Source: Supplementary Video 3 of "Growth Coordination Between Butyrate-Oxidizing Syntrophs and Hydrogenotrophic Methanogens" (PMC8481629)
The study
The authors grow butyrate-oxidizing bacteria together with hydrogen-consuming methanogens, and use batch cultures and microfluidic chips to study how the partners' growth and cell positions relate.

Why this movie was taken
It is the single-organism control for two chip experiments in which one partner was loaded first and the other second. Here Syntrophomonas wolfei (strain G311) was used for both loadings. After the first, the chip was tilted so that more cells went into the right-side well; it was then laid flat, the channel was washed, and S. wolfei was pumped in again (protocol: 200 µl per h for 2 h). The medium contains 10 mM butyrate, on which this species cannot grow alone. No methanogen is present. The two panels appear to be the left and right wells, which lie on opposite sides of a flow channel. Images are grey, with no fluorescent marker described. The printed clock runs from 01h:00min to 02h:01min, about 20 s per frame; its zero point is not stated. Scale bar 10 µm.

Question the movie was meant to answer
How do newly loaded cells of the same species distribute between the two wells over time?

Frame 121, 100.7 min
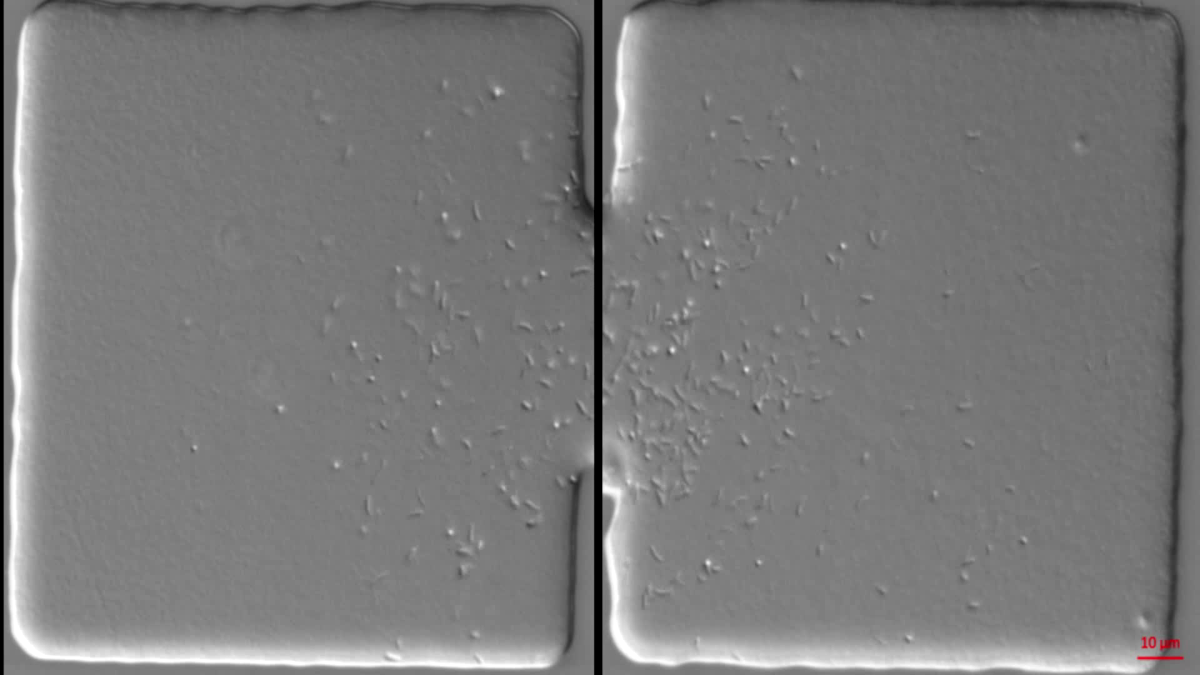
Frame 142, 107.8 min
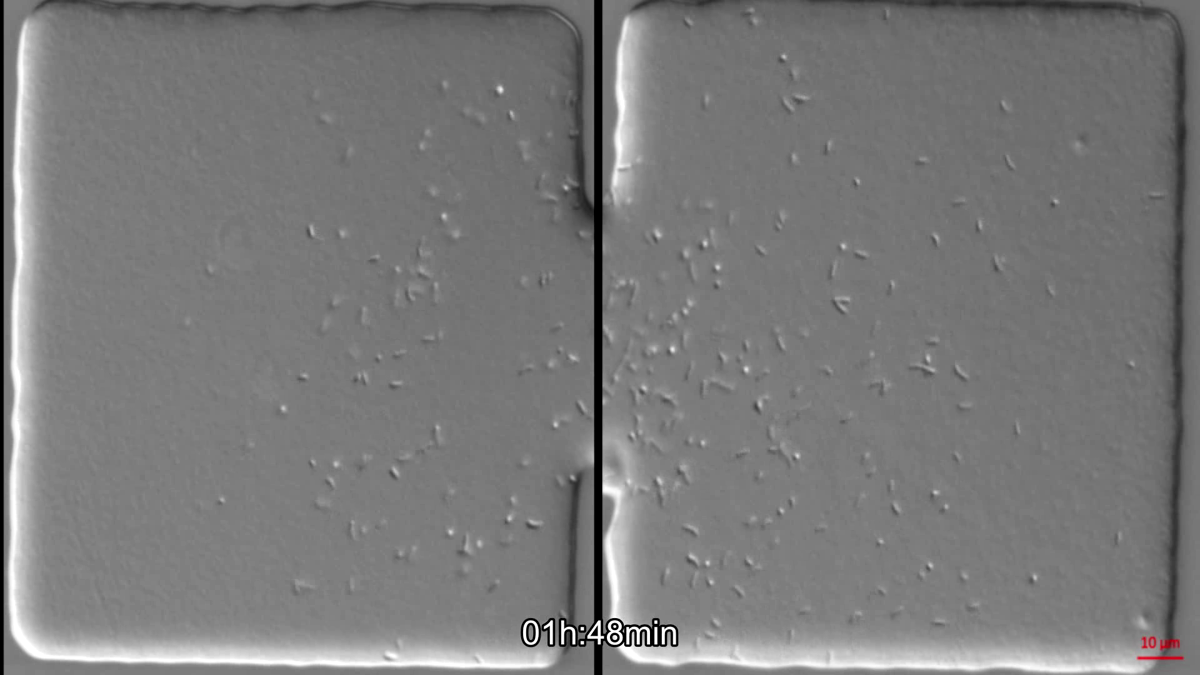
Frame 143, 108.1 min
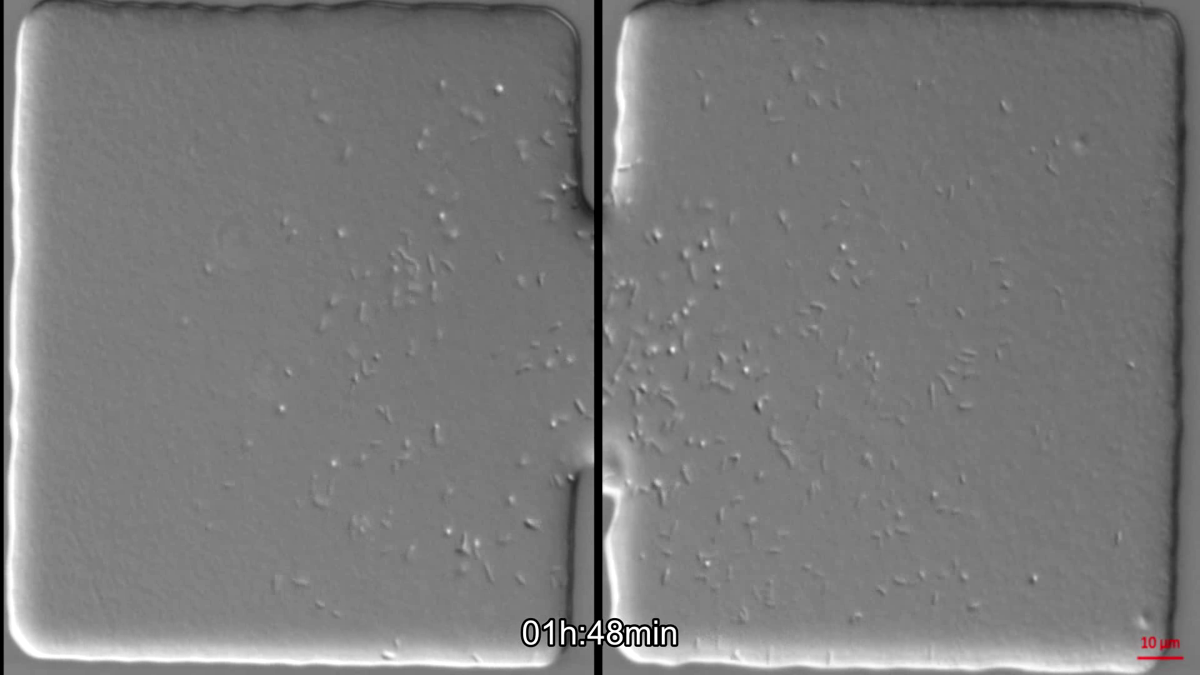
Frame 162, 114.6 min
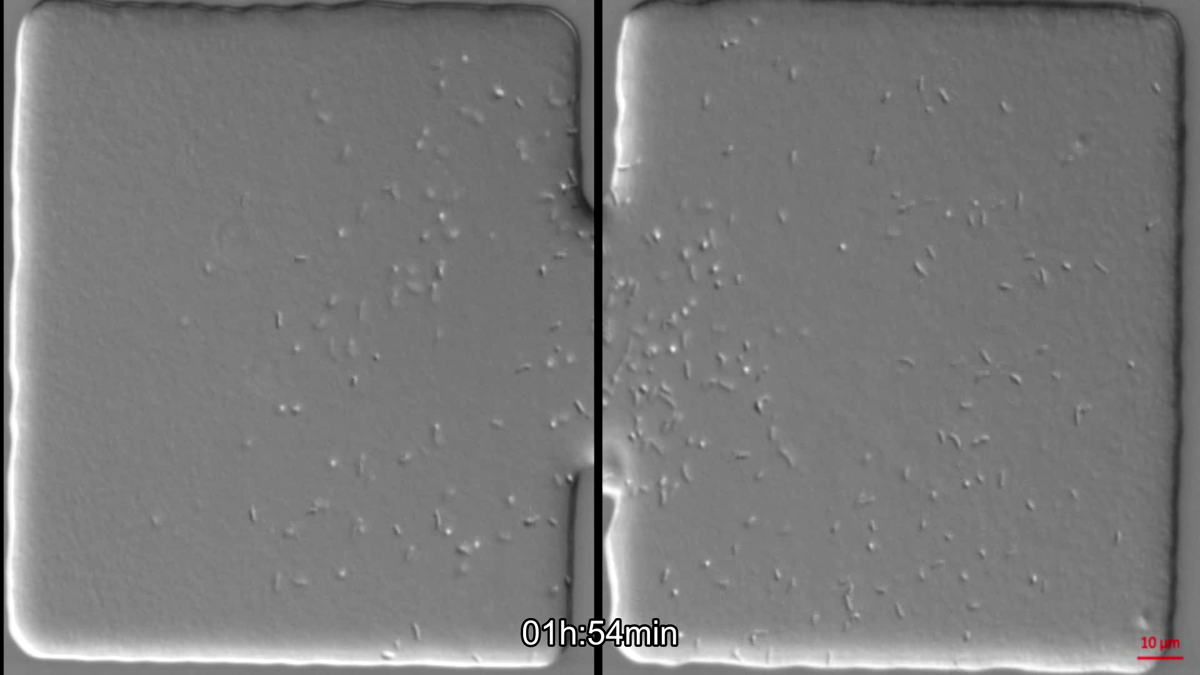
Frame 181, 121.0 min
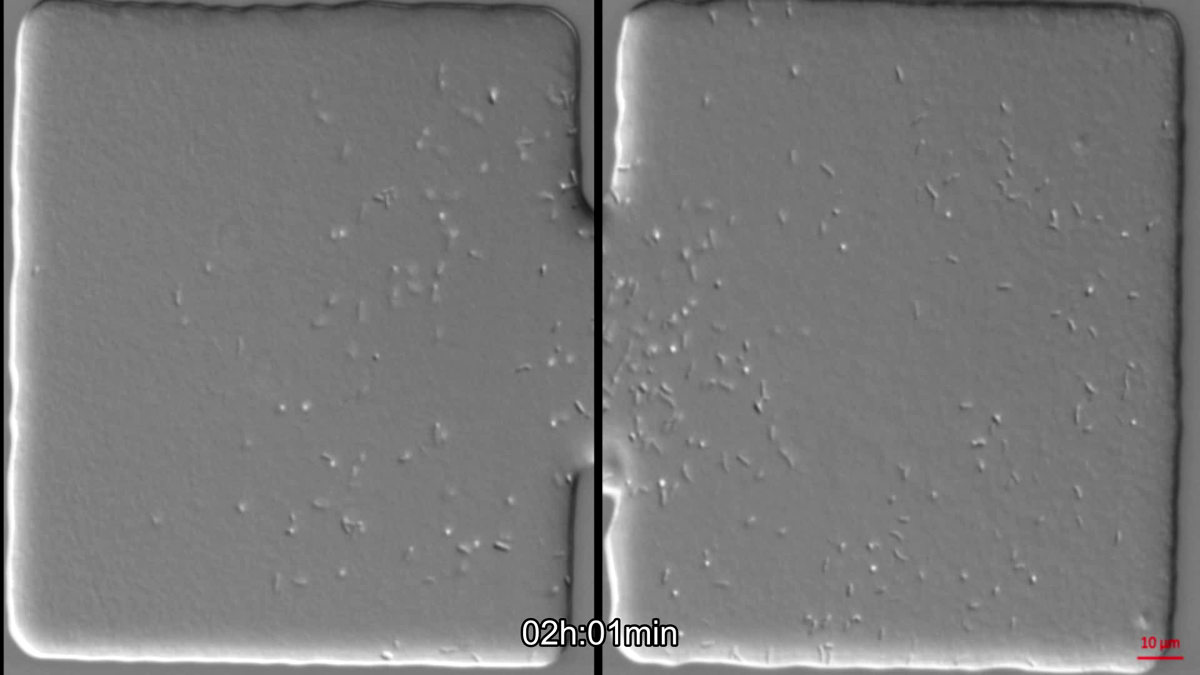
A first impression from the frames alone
Loose cells move inward together and leave a persistent cell-free gap behind an unmoving attached crowd. Seen: the dense loose cells near the mouth at 100-102 min lie mostly in the deeper half of the well by 115-121 min. A sparse gap opens behind them while the anchored crowd keeps its pattern. Established: diffusion alone broadens a cloud and tends to refill such a gap. Inference: something moves the loose cells inward at very roughly 2 µm per min. Candidates are slow water loss through the chip walls drawing fluid into a dead-end well, an eddy driven by the channel, or directed swimming. One swimming option is an obligate anaerobe moving away from traces of oxygen or another signal brought in by the channel. Cells leaving through the mouth into a cleaned channel, or settling out of focus, could help empty the gap. If flow is the cause, it also moves cells in the two-species movies and must be subtracted before invoking partner attraction.

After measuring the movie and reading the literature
Loose bacteria drift deeper into one dead-end well
In one well of a chip holding a single bacterial species, the cloud of loose cells moves inward at about 2-4 micrometres per minute, faster than their random jitter would carry it, past cells stuck at the entrance; what moves them was not tested.

The cause is untested: no dead cells, beads, humidity or oxygen control exists in these files. What follows concerns mainly one well of one movie.

Syntrophomonas wolfei was pumped past two facing wells. Some cells in the right well stick near its mouth; others are loose. The first reader saw the loose ones move inward together, and this holds in the right well.

The movie has about 120 real images 30 s apart, with near-repeats and one splice at frames 142/143. Median depth of loose right-well cells goes from 34 to 78 µm between frames 118-126 and 171-181, with 82-110 cells per image. The cloud's peak and rear move at 3.8-3.9 µm/min. Deep pair displacements grow with lag. Before the crowd came, 3 of 11 right-well tracks, perhaps only two cells, moved 32-46 µm inward; the other 8 stayed. Of 50 stuck objects, 39 stayed in place.

The proposed refutation fails in the right well: total visible objects hold at about 300 after frame 143 while the deep zone gains. Diffusion with loss at the mouth gives a median of 46 µm at D=0.4, although D=0.8 does reach the observed 90th percentile. The gap is sparse, not empty, and partly reflects the fall in new cells at the right mouth after about 103 min.

Evidence against a general effect: late deep pairs in the left well show almost no drift. Neither of two other movies shows a travelling cloud. Video 2 has early inward drift (74% of 27 left tracks, 3 of 3 right) that vanishes on the left later; Video 1 is near even (58% of 136, 52% of 130), most cells being anchored.

I infer slow inflow at about 50%, because scatter fits passive rods and three zones along the wall move inward. Water loss through 170 µm silicone is the leading source at about 30%, but well depth is unstated, the cloud rear does not slow as predicted, and my estimate is too weak for deep wells. Biased swimming and vertical overturning remain open.

One further event, n=1: loose cells within 15 µm of the left mouth fell from 33 to 22 between 94.6 and 98.6 min while those at the right rose from 15 to 39; both then fell. Entry side may therefore vary without a partner. Inward drift itself does not create a side preference.

The paper reports only entry without preference. PDMS water loss from small chambers is known (PMC9599855); only this measured case is new.

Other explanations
1. Diffusion plus loss to the channel. Simulated from actual right-well start positions, absorbing mouth: final median 46 µm at D=0.4 and 54 at D=0.8, against 78 observed. Against my reading: at D=0.8 the 90th percentile (108 µm) equals the observed one, so only the median and lower percentiles reject it; and the simulation has no sticking or new arrivals. Not run for the left well. About 5% as sole cause in the right well; open for the left.

2. Loss from focus or sticking. Cannot add about 30 loose deep cells; total count does not fall. Under 5% as sole cause in the right well. In the left well the loose count halves and all-object counts were not made, so it may matter there.

3. Directed swimming away from the channel (oxygen trace, fresh medium). A sluggish biased swimmer could give the same drift and scatter. Against: scatter no larger than passive rods; stated anaerobic glove box. About 20-25%.

4. Flat eddy driven by the channel. Should carry cells in on one side and out on the other; all three zones go inward. About 3%. Vertical overturning is not excluded, one focal plane only. About 10%.

5. Residual tilt. Should move both wells' cells the same way; the fronts move apart. Under 3%, resting on the weaker left-well evidence.

6. Salt-gradient driven motion. Needs a gradient kept up for tens of minutes. About 5%.

7. Slow yielding of the soft chip after a pump change. About 5%.

8. Drift, splice or display artefact. Excluded for the right well: fiducials are fixed to below 1 px and movement is seen on both sides of the splice.

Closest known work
Nearest opened besides the source: PMC9599855 (passages). 1 µm beads in closed PDMS microchambers; water leaves through PDMS over hours and beads stick to walls. Same: PDMS water loss affects particles in small chambers. Differs: sealed chambers, beads, no open mouth, no inward drift measured.
PMC8481629 (opened): the same movie; reports only which well cells enter.
PMC9686125 (abstract only): colloids driven into microgrooves by an imposed salt gradient; notes such dead ends allow no net particle-laden flow.
PMC9933534 (abstract only): diffusiophoresis and diffusio-osmosis into a dead-end channel.
PMC9995442 (abstract only): retaining motile cells in cultivation chambers.
Left as new: a measured inward drift of S. wolfei in this control, in one well of one movie. Flow to dead ends by water permeation through PDMS is, from memory, an established effect; my searches returned no direct open paper, so that is not a test.

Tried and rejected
Slope fit per depth band: noisy, from -3 to +9 µm/min, not used. Pair fits at 20-60 µm in the right well before frame 141 and in the left well before frame 141: failed, density gradient swamps the peak; some late left fits also failed, e.g. -2.6±1.2 µm at 2 min. Gated nearest-pair matching underestimates speed and serves for sign only. Linear fall of speed with depth: not decided, front slows and rear does not. Loose counts fall across the splice in both wells (130 to 87, 82 to 47), but the all-object right-well count does not, so this is not read as real loss there. First script on the other movies gave no output, redone. A long inward left-well streak in Video 2's kymograph was not recovered by the tracker and is not counted.

